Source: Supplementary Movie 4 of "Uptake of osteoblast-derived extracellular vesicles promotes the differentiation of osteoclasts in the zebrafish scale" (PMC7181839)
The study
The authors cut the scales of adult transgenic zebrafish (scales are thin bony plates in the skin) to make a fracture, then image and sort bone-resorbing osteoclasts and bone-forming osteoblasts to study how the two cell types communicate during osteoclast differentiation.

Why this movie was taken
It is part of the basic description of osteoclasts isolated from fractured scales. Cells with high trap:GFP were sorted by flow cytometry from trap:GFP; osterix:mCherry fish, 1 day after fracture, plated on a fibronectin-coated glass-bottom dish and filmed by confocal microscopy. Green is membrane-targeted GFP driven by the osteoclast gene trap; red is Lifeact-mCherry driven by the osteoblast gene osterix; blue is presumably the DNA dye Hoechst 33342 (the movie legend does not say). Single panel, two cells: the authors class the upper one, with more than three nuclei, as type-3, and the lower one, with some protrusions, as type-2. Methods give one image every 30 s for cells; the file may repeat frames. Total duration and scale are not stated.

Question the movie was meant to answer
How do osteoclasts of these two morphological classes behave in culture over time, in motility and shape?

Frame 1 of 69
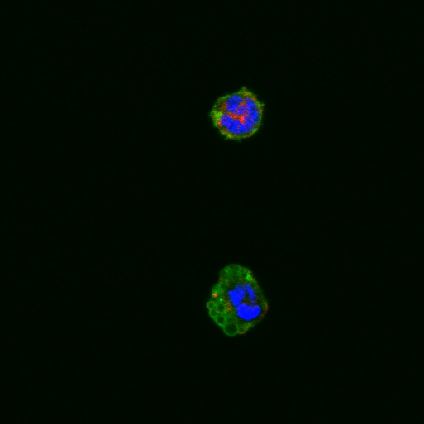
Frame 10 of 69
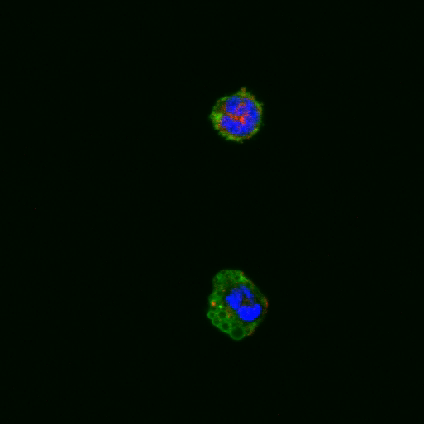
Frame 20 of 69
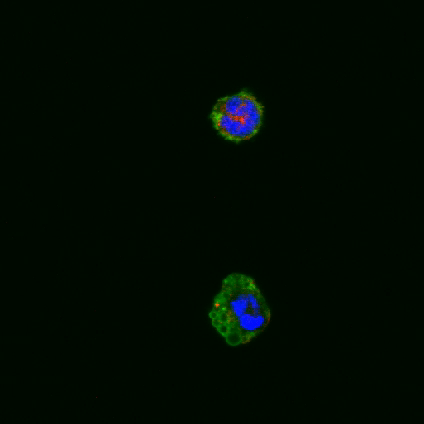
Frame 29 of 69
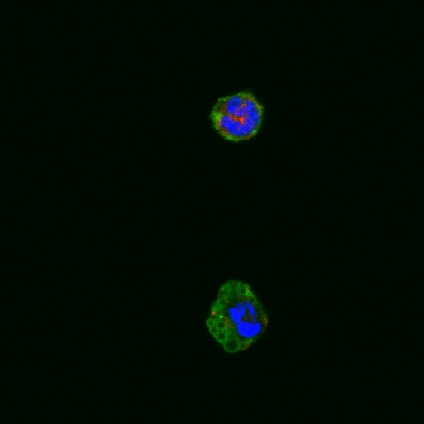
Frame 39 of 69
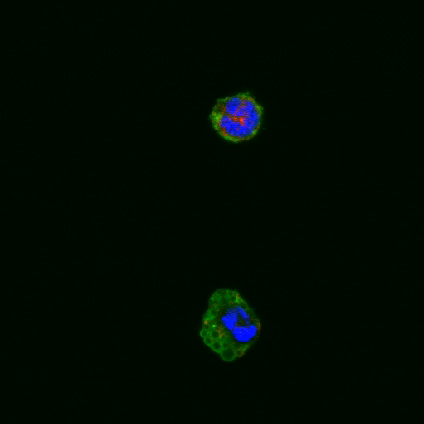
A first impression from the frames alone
Type-2 osteoclast travels more than half its length as a rigid body, without visible protrusion or contraction. Frames show: the cell ends roughly 0.65 of its length farther along, mostly away from its neighbour, while its outline, notch, bulge and compartments keep their arrangement. The type-3 cell hardly moves, so stage drift is too small to explain this. Established knowledge: crawling leukocyte-lineage cells usually extend and retract an edge or contract the rear. Inference: either a thin lamella below this section pulls the cell (a gliding mode carrying a stiff, vacuole-filled body), or a weakly attached cell is pushed by flow or tilt. This matters because the authors' legend calls the cell actively migrating.

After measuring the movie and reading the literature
Rigid sliding osteoclast: drifting or crawling, unresolved
One bone-resorbing cell described as actively migrating slides two thirds of its length without changing shape while jittering and twisting, so it may be loosely attached and carried along rather than crawling, but the movies cannot settle which.

Two osteoclasts sorted from fractured zebrafish scales lie on fibronectin-coated glass. The authors say the type-2 cell actively migrates while the type-3 cell settles. The first reader noticed that the mover keeps its shape.

That is correct, for this one cell. The file has 29 distinct images, about 14 minutes at the stated interval (inferred). The cell travels 46.6 pixels relative to its neighbour, 0.66 of its length. In one common pipeline its image after shift and rotation keeps a median correlation of 0.986 with the start, the highest of six cells; the three type-2 cells of Movie 3 fall to 0.82-0.90. So rigidity is real, and is not typical of type-2 cells: 0 of 3 others show it. Stage drift is excluded by the still neighbour.

The motion is also jittery. The cell shifts by about 1.8 pixels per axis and twists 4.8 degrees per step, and is displaced even between the two channels of one frame, several times more than the settled cell. A free sphere of this size would jitter somewhat more (scale assumed). No green skirt shows around it, though the measure is only weakly sensitive. This fits a loosely held cell carried by slow flow or tilt, which I put at about even odds.

The comparison movie helps less than it first seems. All 3 of 3 type-2 cells there head the same way across the image as this cell, and the type-1 cell stays. But they share a dish, and the two movies agree only at p about 0.05. In common time windows their speeds differ about two-fold and change order, and their residual steps are uncorrelated, unlike one uniform push. Protruding area is slightly larger at the front in 4 of 4 moving cells, though it does not predict the next step. I withdraw my earlier claim that their polarity differs; that measure was unsound. Within this movie, bounded rotation, absence of rolling and persistent sideways steps also speak against free drift.

Seen: rigid, jittery translation of one cell. Untested: what moves it. Active gliding on a contact below the section remains a serious rival. Figure 2e and the supplements I read contain no tracks, beads or inhibitors. Drift mistaken for directed migration is a known pitfall; weakly adhering amoebae that glide do so with visible protrusions. The useful result is a caution: this cell alone does not demonstrate active migration. Beads, a rotated dish or basal-plane imaging would decide.

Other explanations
R1. Active gliding on a hidden basal contact (thin lamella or podosomes), about 35%. For: persistent sideways steps, stable section and bounded rotation, a slight frontal excess of protruding area, unequal speeds of Movie 3 cells, and settled neighbours. Against: no skirt in this section, no shape change, in-frame jitter. The basal plane was not imaged.

R2. Active movement toward a common cue in both movies, about 12%. For: shared bearing with independent speeds. Against: no cue is described, and the link between movies is only p about 0.05. It would still need R1 to explain rigidity in this cell.

R3. Stage drift, focus change or editing, under 3%. The settled type-3 and type-1 cells stay; repeated frames affect only the time base.

Within the passive reading, flow and tilt are not separated. Size against speed is not usable, because speeds vary over time and the dim cell's area is uncertain.

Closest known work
Nearest: PMC7181839 (source; passages opened): same cell and displacement, called active migration. Left as new: the measured rigidity and jitter of one cell, and the doubt this casts on its label.

PMC3212573 (passages opened): Dictyostelium with reduced adhesion glides, and detached cells swim at about 3 um/min, using pseudopods and side bumps. Same: weak adhesion with net travel. Differs: protrusions are visible there, none here.

PMC4334969 (passages opened): global drift from fluid flow or sample movement can mimic directed migration; passive particles are used to measure it. Same pitfall, different system.

PMC5482982 and PMC6443987 (abstract openings only): osteoclast movement and states on bone, not rigid sliding.

Seven searches found no reanalysis of these movies.

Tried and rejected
Withdrawn from my first submission: differing polarity in Movie 3; near-equal speeds as evidence for a common push; four-cell bearing p of 1e-4.
Stage drift: rejected.
Shared flow gusts: no step correlation in 3 of 3 pairs.
Protrusion-to-step link: none in 4 of 4 moving cells, low power.
Skirt in the aligned mean: none; control weakly positive in one frame.
Raster tearing: inconclusive, channels disagree.
Free-sphere model: not adopted in full.
A check returned nothing and was redone as a check.

